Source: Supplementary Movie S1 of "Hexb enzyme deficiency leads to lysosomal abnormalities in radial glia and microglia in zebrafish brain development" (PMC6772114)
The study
The authors disrupt hexb, the gene for a subunit of the lysosomal enzyme β-hexosaminidase that is deficient in Sandhoff disease, in zebrafish. They image living larvae to ask what loss of the enzyme does to different brain cell types during early development.

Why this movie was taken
It belongs to the first imaging of acidic organelles in the brain, with microglia (brain macrophages) labelled. It shows the optic tectum of a live, anaesthetised larva at 4 days post fertilisation. Green is GFP driven by the mpeg1 promoter, marking microglia; magenta is LysoTracker Red, which stains all acidic organelles, including lysosomes. Three panels show the same field: green left, magenta middle, merge right. Confocal imaging, 20× water-dipping objective; scale bar 20 µm. The caption does not say whether the larva is a control or a hexb-targeted (Cas9/gRNA-injected) one. No clock or interval is given; the 76 frames are probably successive focal planes of a z-stack rather than time points, but this is not stated.

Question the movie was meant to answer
Where is LysoTracker signal found in the tectum, and how does it relate to the microglia?

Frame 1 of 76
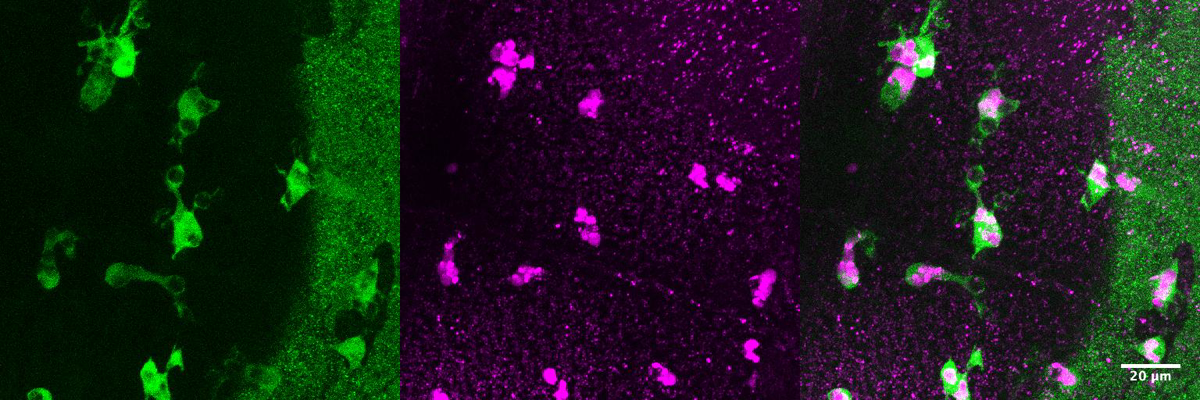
Microglia, the brain's resident macrophages, are clearing and digesting material in the larval optic tectum. In zebrafish of this age they are known to engulf many dying neurons, and the phagosomes then fuse with lysosomes, where acid hydrolases break down the cargo. β-Hexosaminidase is one of these enzymes; without it, GM2 ganglioside and related glycoconjugates accumulate. LysoTracker reports where acidic compartments are and how large they are, but not whether digestion inside them succeeds.

Here the mpeg1-GFP microglia are spread singly or in small groups, and nearly every cell body is packed with a lobed LysoTracker cluster several micrometres across. These are probably phagolysosomes or grouped lysosomes. Several cells extend short processes ending in rounded, GFP-rimmed pockets with little LysoTracker inside, perhaps phagosomes not yet acidified. The surrounding tissue has only tiny scattered puncta, presumably lysosomes and other acidic organelles of neurons and radial glia, so acidic volume is concentrated in microglia. One large cluster beside a GFP-positive cell lacks a clear GFP outline; it may belong to a dim microglia or one lying mostly outside this plane. The diffuse GFP haze at one side does not outline microglia.

Large acidic compartments alone cannot reveal the genotype, and if the frames are focal planes, later differences will reflect depth.

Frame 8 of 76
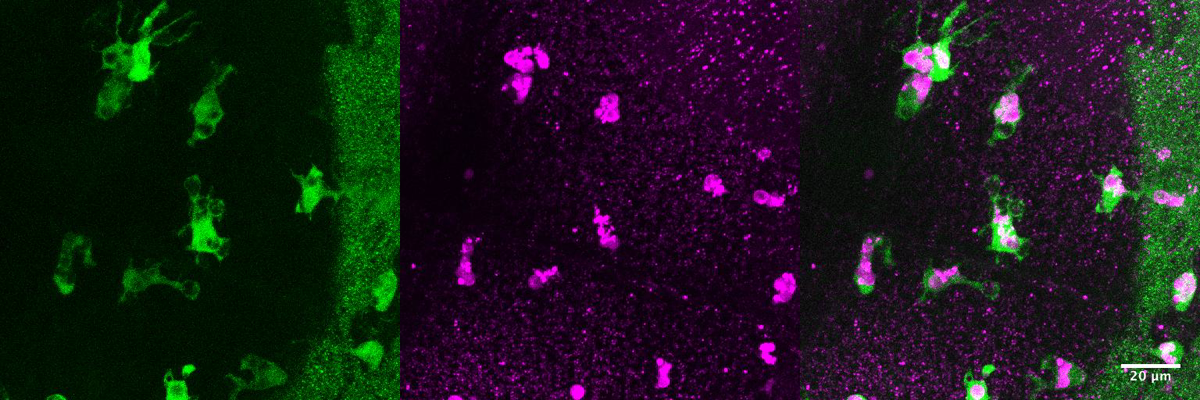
The microglia are surveying and holding engulfed or half-engulfed material on processes, while their acidic compartments stay large. The central microglia keeps its outermost GFP-rimmed pocket on a long neck, drawing it only about 2 µm nearer the soma, and forms another small loop beside its second pocket. This is at most the start of actin- and motor-driven retrieval. The pockets remain nearly free of LysoTracker, so acidification or lysosome fusion is not yet visible. Its neighbour holds a similar LysoTracker-free pocket about 18 µm out on one side, and the uppermost group spreads longer branches.

The LysoTracker cluster lacking a clear GFP outline stretches and moves about 10 µm away from the adjacent GFP-positive cell, beyond the common tissue drift, and for a few frames a GFP-positive cap lies against it. It therefore probably sits in a separate, dim or obscured microglia.

The same somata and many tissue puncta persist and drift together while processes remodel progressively, so I now favour a time-lapse over the focal-plane series suggested earlier. Without an interval, no speeds can be given.

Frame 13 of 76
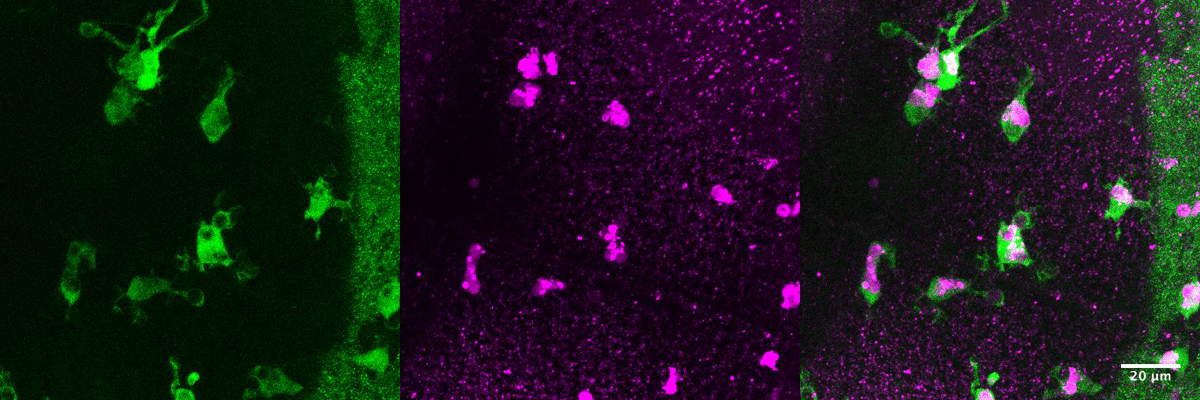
The microglia keep reworking their pockets, and one pocket held far from its soma takes on its first acid signal. The central microglia's neighbour still carries its pocket about 18 µm out on a thin neck. The lumen, LysoTracker-free before, gains a faint even haze in the last few frames, which suggests early acidification or dye-binding cargo.

The central microglia draws its outermost pocket onto the soma within about two frames. That pocket then loses its rounded outline, leaving one clear GFP-rimmed pocket beside the soma, still with little LysoTracker inside. The microglia above it withdraws its lower tail and its dark pocket fills in, giving a teardrop-shaped cell. Some of these may be abandoned cups; elsewhere in the zebrafish tectum about 40% of phagocytic cups abort (PMC9674339). Slipping out of focus is also possible.

Meanwhile, the uppermost group extends a branch that ends in a rounded, GFP-rimmed tip, perhaps a new cup. The large LysoTracker clusters rearrange their lobes but remain in the somata, so the processes remodel largely without them. The cluster lacking a clear GFP outline moves further from its neighbour, supporting a separate cell.

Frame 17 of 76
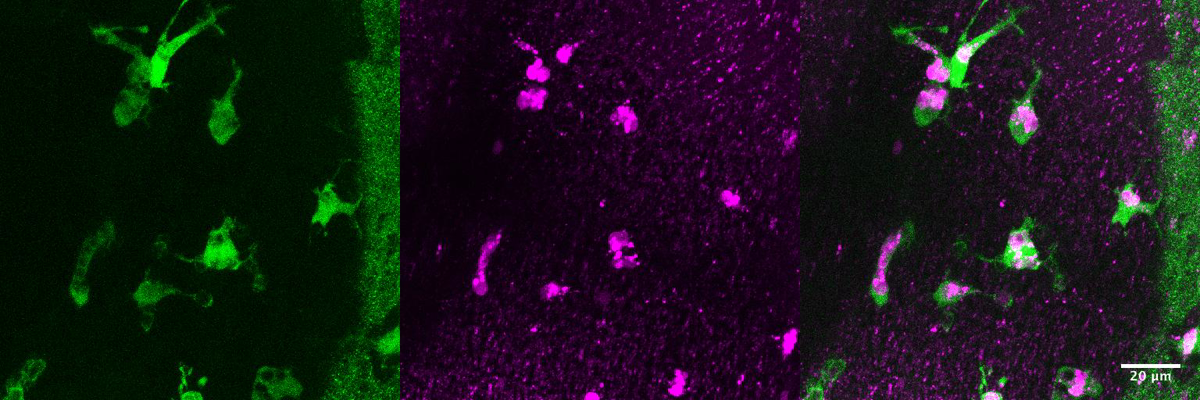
The microglia are now carrying acidic compartments into their branches, so my statement that processes remodel largely without them no longer holds. In the uppermost group, one LysoTracker-positive cluster moves from a soma into the base of a spreading branch, while smaller bodies string out along another. This is probably microtubule-based transport, or acidic organelles swept forward with cytoplasm. In other tectal recordings Lamp1-labelled lysosomes stayed mostly in the soma (PMC9674339), so whether these bodies supply distal phagosomes is open.

The central microglia's remaining pocket collapses onto its soma as LysoTracker outlines a darker core just beneath. Lysosomes could be fusing with the engulfed pocket, but a rearrangement of the existing cluster would look similar. In its neighbour's distant pocket the LysoTracker haze becomes clearer, rising to about three times the surrounding tissue, as expected if acidification is under way.

The lower-left microglia straightens and its acidic cluster stretches along it. Much of this comes with a movement that streaks tissue puncta, so focus or motion may contribute; clusters vanishing beside the GFP haze then are not evidence of lysosome loss.

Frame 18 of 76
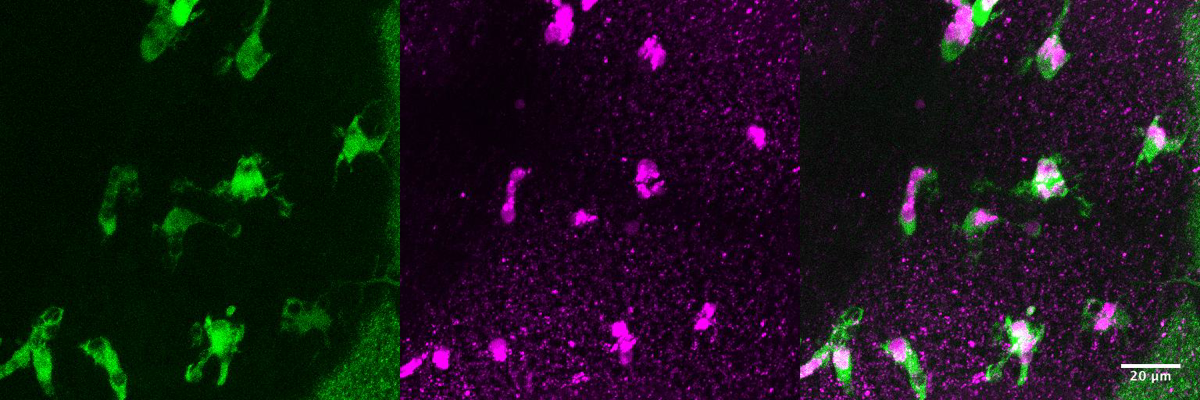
The microglia keep most of their acidic compartment in the soma and seem to reach toward engulfed material held on processes. They have not migrated: the larva or field shifts by about 24–28 µm, carrying somata, LysoTracker clusters and tissue puncta together, pushing the uppermost group partly out of view and revealing more loaded microglia below.

In the central microglia's neighbour, the GFP-rimmed pocket on its thin neck now holds a clearer but still weak LysoTracker haze, and the cell's main cluster tapers toward that neck. This supports a weakly acidic phagosome, with acidic organelles perhaps approaching it; no fusion is visible. The central cell's dark core remains LysoTracker-rimmed, so its filling is not shown.

The lower-left cell's cluster stays elongated now that the streaking has gone, and bends with the cell, so motion did not create that shape. The dim microglia near the haze shows a large, LysoTracker-poor GFP loop, possibly a phagocytic cup.

The same cells and puncta reappear in the same arrangement, merely displaced, so this is a sideways movement between time points rather than a step to a new depth.

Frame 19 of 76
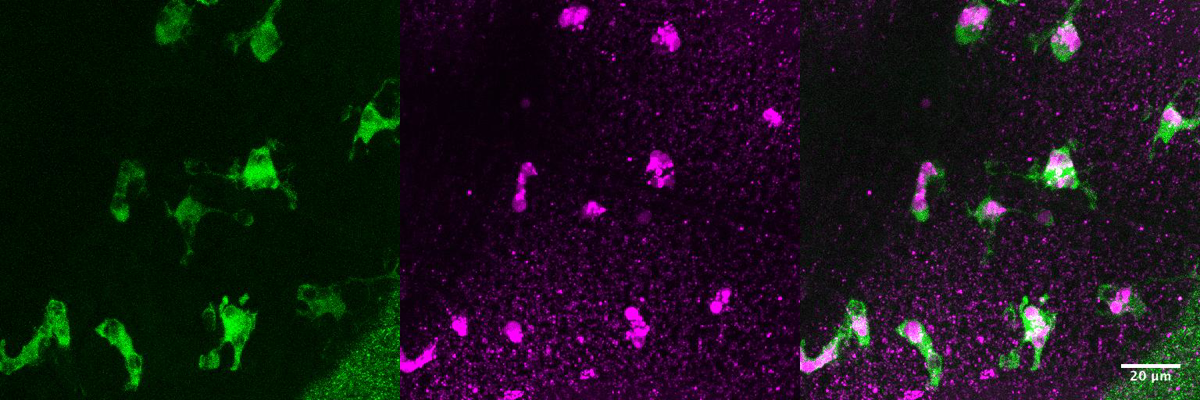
The microglia mostly hold their cargo in place while extending processes, with no visible step in digestion. Somata, acidic clusters and tissue puncta shift together by about 5–9 µm, unevenly across the field as if the larva also turned slightly, so this is field movement, not migration.

The central microglia's neighbour still holds its pocket about 18 µm out on the thin neck. The weak LysoTracker haze persists across the lumen, which fits a mildly acidic phagosome, but the bright cluster tapering toward the neck has not entered it, so neither retrieval nor lysosome fusion is seen. The same cell's fine processes, including a longer one opposite the uppermost group, become clearer, through extension or a slight depth change.

The elongated cluster in the microglia to its left resolves into a chain of rounded bodies, probably several separate phagolysosomes packed along a narrow cell. Below, one microglia carries a GFP-rimmed, LysoTracker-poor swelling on its tail and another has similar pockets beside its loaded soma, suggesting that non-acidic and strongly acidic compartments commonly coexist within one cell.

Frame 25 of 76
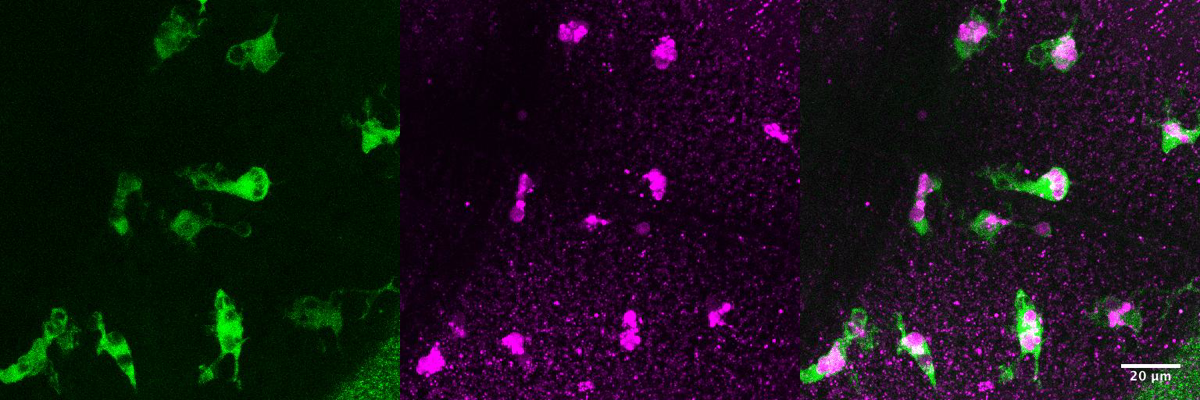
The microglia reach out with GFP-rimmed cups and change polarity, while most acidic load stays in their somata. The lowest brightly labelled cell drops its many short ruffles and sends up one stalk ending in a ring. The stalk then shortens and thickens, leaving the pocket against a spindle-shaped body, as expected if actin builds a phagocytic cup and the cell draws it in. LysoTracker does not fill this pocket.

The central microglia withdraws its rear process and thickens the opposite, loop-tipped branch, becoming club-shaped with its phagolysosomes packed in the rounded soma. One uppermost cell also forms a LysoTracker-poor loop that closes into a ring against its soma.

The neighbour's necked pocket keeps its distance but not its faintness: its LysoTracker signal rises by about half over this interval, so acidification advances about 18 µm from the soma. Bright acidic material reaches into the base of the neck but not to the pocket. In other tectal recordings early endosomes, rather than lysosomes, entered such branches first (PMC9674339), so the acid may not come from delivered lysosomes.

This ordered extension and retraction beside persisting tissue puncta again shows change over time rather than depth.

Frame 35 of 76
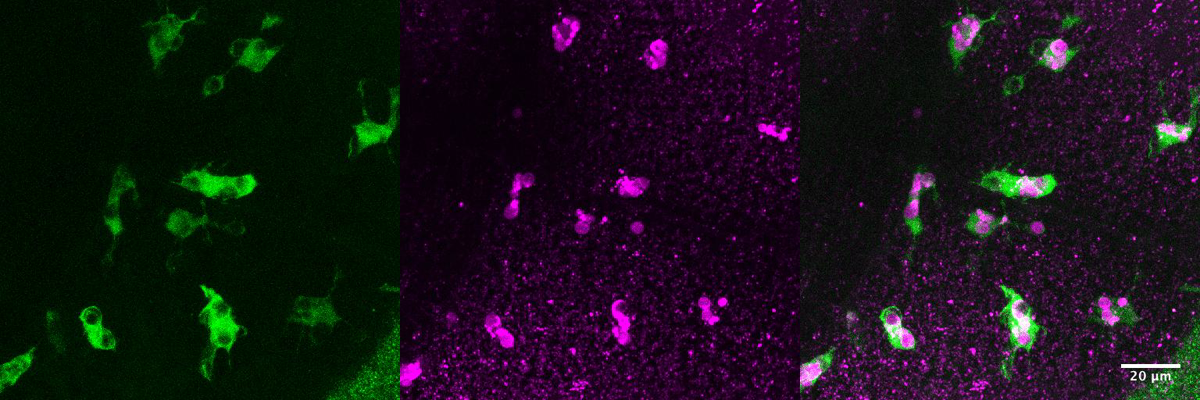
Two microglia are acidifying pockets where they lie, without first hauling them into the soma. In the central microglia's neighbour, the pocket's LysoTracker signal rises a further 40% or so into a compact body, still 18–19 µm from the soma and little changed in size, while the tissue signal around it stays level; focus is therefore an unlikely cause. A small acidic body separates from the main cluster and stays in the neck. Proton pumping by the phagosome's own membrane or delivery by small vesicles could explain the rise; no fusion is resolved. In the dim lower-right microglia, a hazy pocket at the cell margin roughly triples in signal and almost matches the established bodies beside it.

A spindle-shaped microglia beside the large, bright lower cell sends out an empty GFP-rimmed cup. The stalk shortens, then an already bright body emerges from the soma's load into the base of the cup and moves up inside the rim. This looks like an existing phagolysosome sliding outward, so it need not mean new digestion.

The central microglia shortens its clubbed end and shifts its cluster several micrometres toward its looped branch, whose pocket stays LysoTracker-poor. An uppermost cell extends a similarly empty cup on a long stalk.

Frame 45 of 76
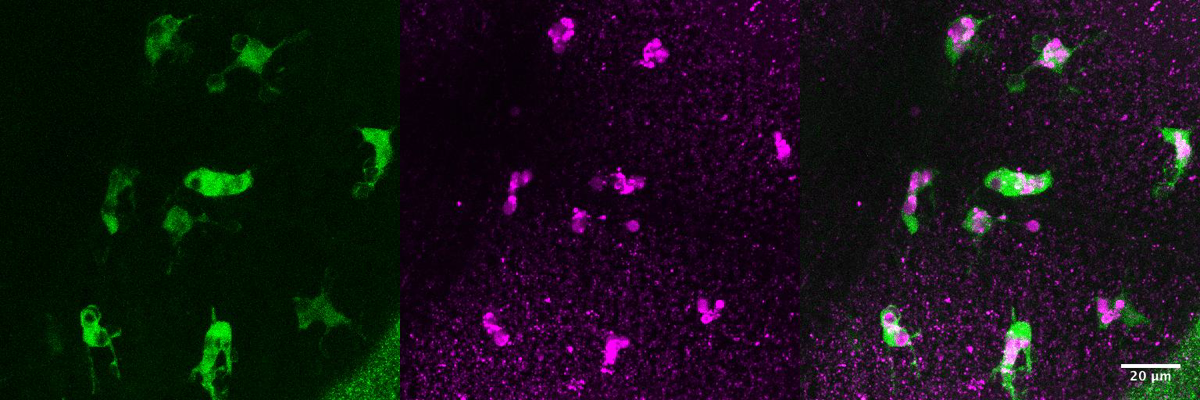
Two microglia are reversing polarity and carrying their digestive load with them. The large lower cell smooths its ruffles, rounds off its upper end and sends long, partly looped processes the opposite way. Its LysoTracker cluster then stretches into their base. The cell at the field edge extends a new ring-tipped process, then elongates into it with its cluster following as the ring loses its outline. Protrusion leads and phagolysosomes follow, probably through cytoplasmic flow and microtubule motors. The lower-left edge cell leaves view while neighbours and tissue puncta stay, which suggests migration.

Acidification spreads to another pocket. In the central microglia, whose outline smooths into a bean shape, the previously LysoTracker-poor pocket gains a steady, clear signal, several times that at the start of the interval, while surrounding tissue does not change. The neighbour's distant pocket still brightens slowly at the same distance. The small body remains in the neck, so continued delivery is not shown. The dim lower-right cell's pocket soon becomes as bright as its other bodies and then levels off. The uppermost cell's stalked cup flattens without gaining clear LysoTracker, possibly an unsuccessful engulfment.

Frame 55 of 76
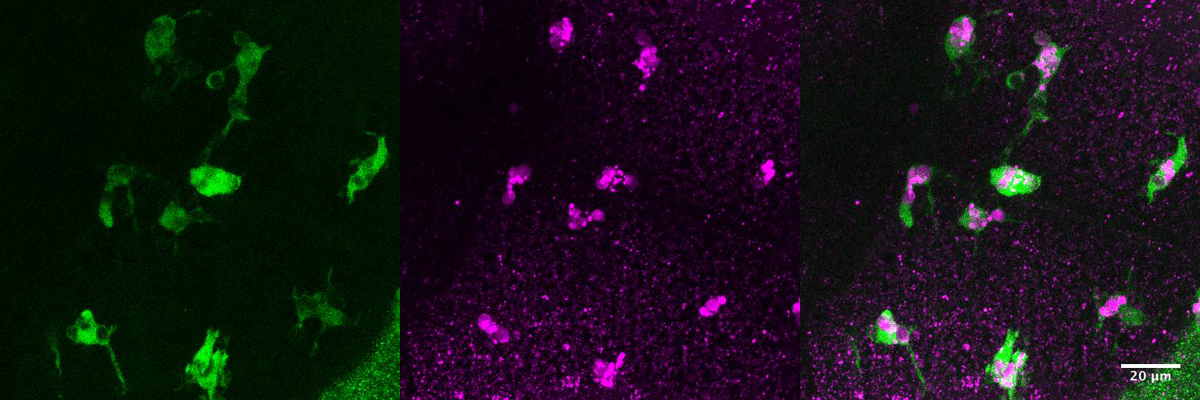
The central microglia's neighbour now hauls in the phagosome that acidified at a distance. The LysoTracker-positive body creeps inward, covers most of roughly 10 µm within about five frames around the middle of the interval, then stops against the soma's cluster, with the small neck body caught between them. Acidification thus preceded retrieval here. Dynein or actomyosin shortening of the neck could pull it. The bodies stay distinct, so docking is seen but not fusion.

The central microglia contracts into a compact shape, and its now LysoTracker-positive pocket comes to lie against its main cluster, probably by a similar gathering of compartments.

An uppermost cell sends a thin stream of acidic material down the stalk of its cup. It reaches the rim, then withdraws without filling the lumen, so a failed or brief delivery is more likely than fusion. The cell then redirects acidic bodies into a second, long pocketed branch that advances until it meets, or overlaps, the central microglia. The ring-shaped pocket against its soma meanwhile starts to gain a LysoTracker haze.

The edge microglia ruffles, then streamlines as its cluster follows the leading process about 9 µm, supporting protrusion-led migration.

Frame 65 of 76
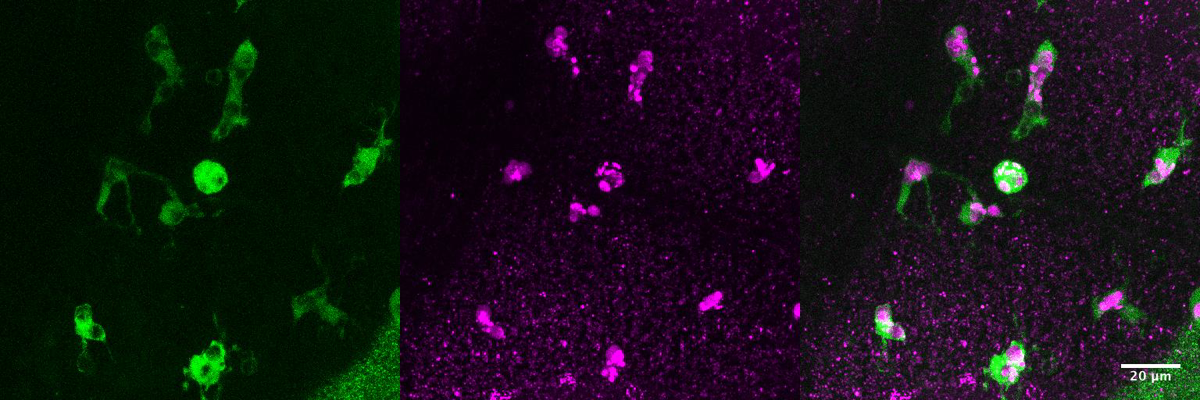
The central microglia may be preparing to divide. It withdraws its remaining polarity and rounds into a nearly process-free sphere about 12–13 µm across, while its packed phagolysosomes spread into a ring of bodies around a LysoTracker-poor centre. In other cells, mitotic rounding uses cortical actomyosin and osmotic swelling (PMC7423972), and the spindle region excludes large organelles. No chromosomes are labelled and no furrow is visible, so early death or simple retraction remains possible.

The long-branched uppermost cell pulls the hazy, ring-shaped pocket beside its soma inside within a single frame; a weakly LysoTracker-positive vacuole then lies in the soma there. This is a second pocket that began to acidify before it was taken in. The cell also pulls its tip off the central microglia, so that meeting was transient. Its thin neck thickens and several acidic bodies file into it behind the pocketed front, with protrusion leading and load following. Its LysoTracker-poor cup loses its visible stalk and fades in place, either abandoned or drifting out of focus. The other uppermost cell likewise sends small acidic bodies into a lengthening process.

The neighbour's retrieved phagosome stays distinct beside the soma cluster, so docking has not led to visible fusion. The lower-left microglia withdraws its long process.

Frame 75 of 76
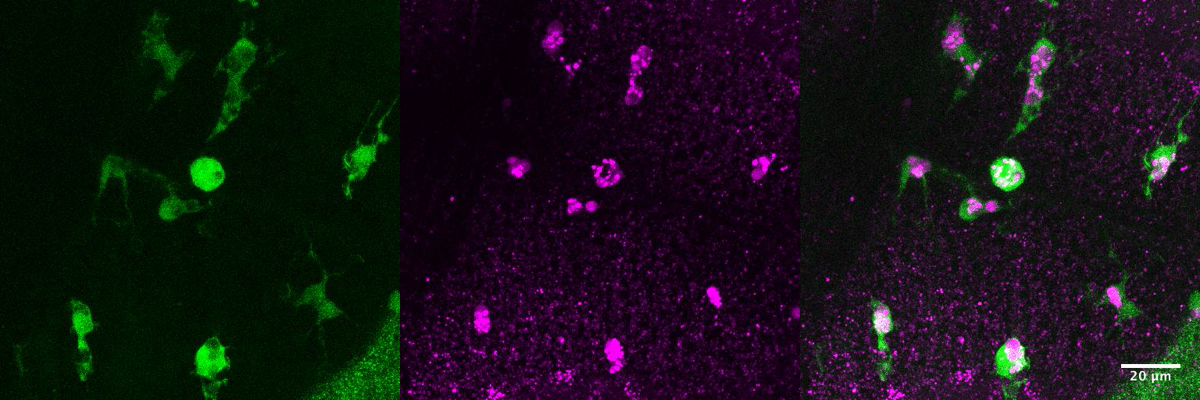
An uppermost microglia is turning another pocket acidic, this time after acidic bodies have reached it. Its load stretches into two groups joined by a narrow chain; the forward bodies gather around the LysoTracker-poor pocket at the base of the advancing front, and that pocket then gains an even haze, about double its earlier signal. This order fits delivery by lysosomes or late endosomes, although fusion itself is not resolved.

The central microglia holds its rounded state but does not divide within view. It stays a smooth sphere about 12–13 µm across, with its acidic bodies still ringed around a LysoTracker-poor centre; they keep changing shape, and the largest seems to break up in the last frames, but they do not spread further. This fits a mitotic hold, but without a furrow or labelled chromosomes division remains unproven; its intact outline gives no sign of fragmentation.

The large lower microglia withdraws its ruffles and fine side process, smoothing around a compact cluster. The edge cell extends thin curling processes, and the dim lower-right cell becomes star-shaped as its cluster compacts. The neighbour's retrieved phagosome remains separate. Throughout, large acidic compartments remain concentrated in microglia, whereas the surrounding tissue retains small puncta; this distribution alone does not reveal the genotype.

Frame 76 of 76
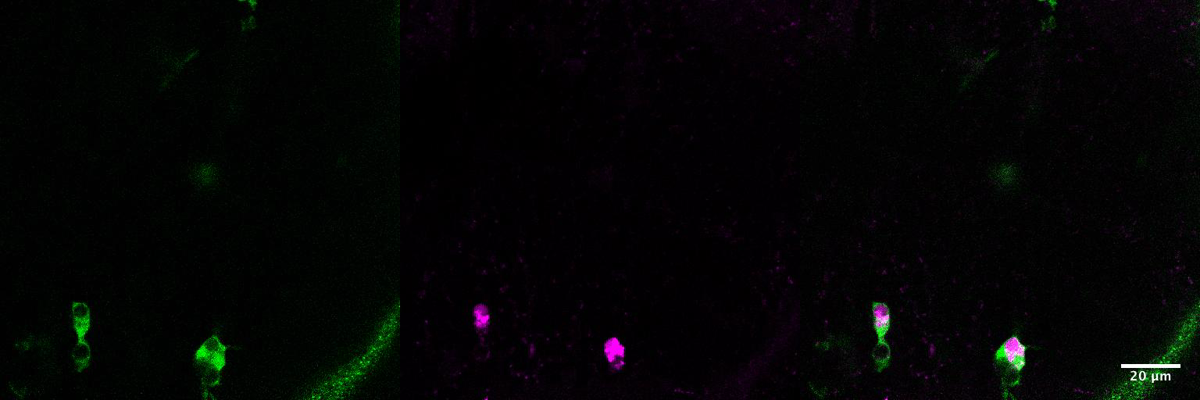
The microglia have not died or unloaded their lysosomes; this last image most likely samples only part of the tissue depth. The rounded central cell fades to a blurred GFP spot, and the upper cells, tissue puncta and even the diffuse tissue signal largely disappear with it, while two lower microglia stay in place, bright and sharp. Earlier frames are therefore probably projections through several planes and this one an incomplete final stack; the companion time-lapse of this study also ends on an empty frame. If so, I should have allowed that apparent docking or cell contact could be overlap in depth.

With less overlap, the two cells show their contents better. Their cytoplasmic GFP is pushed aside by round compartments: some coincide with LysoTracker clusters, as expected for acidic phagolysosomes, while the lower-left cell's tail holds a GFP-rimmed, LysoTracker-poor vacuole. This supports acidic and weakly or non-acidic compartments coexisting in one microglia. Whether the central cell divided remains unknown.

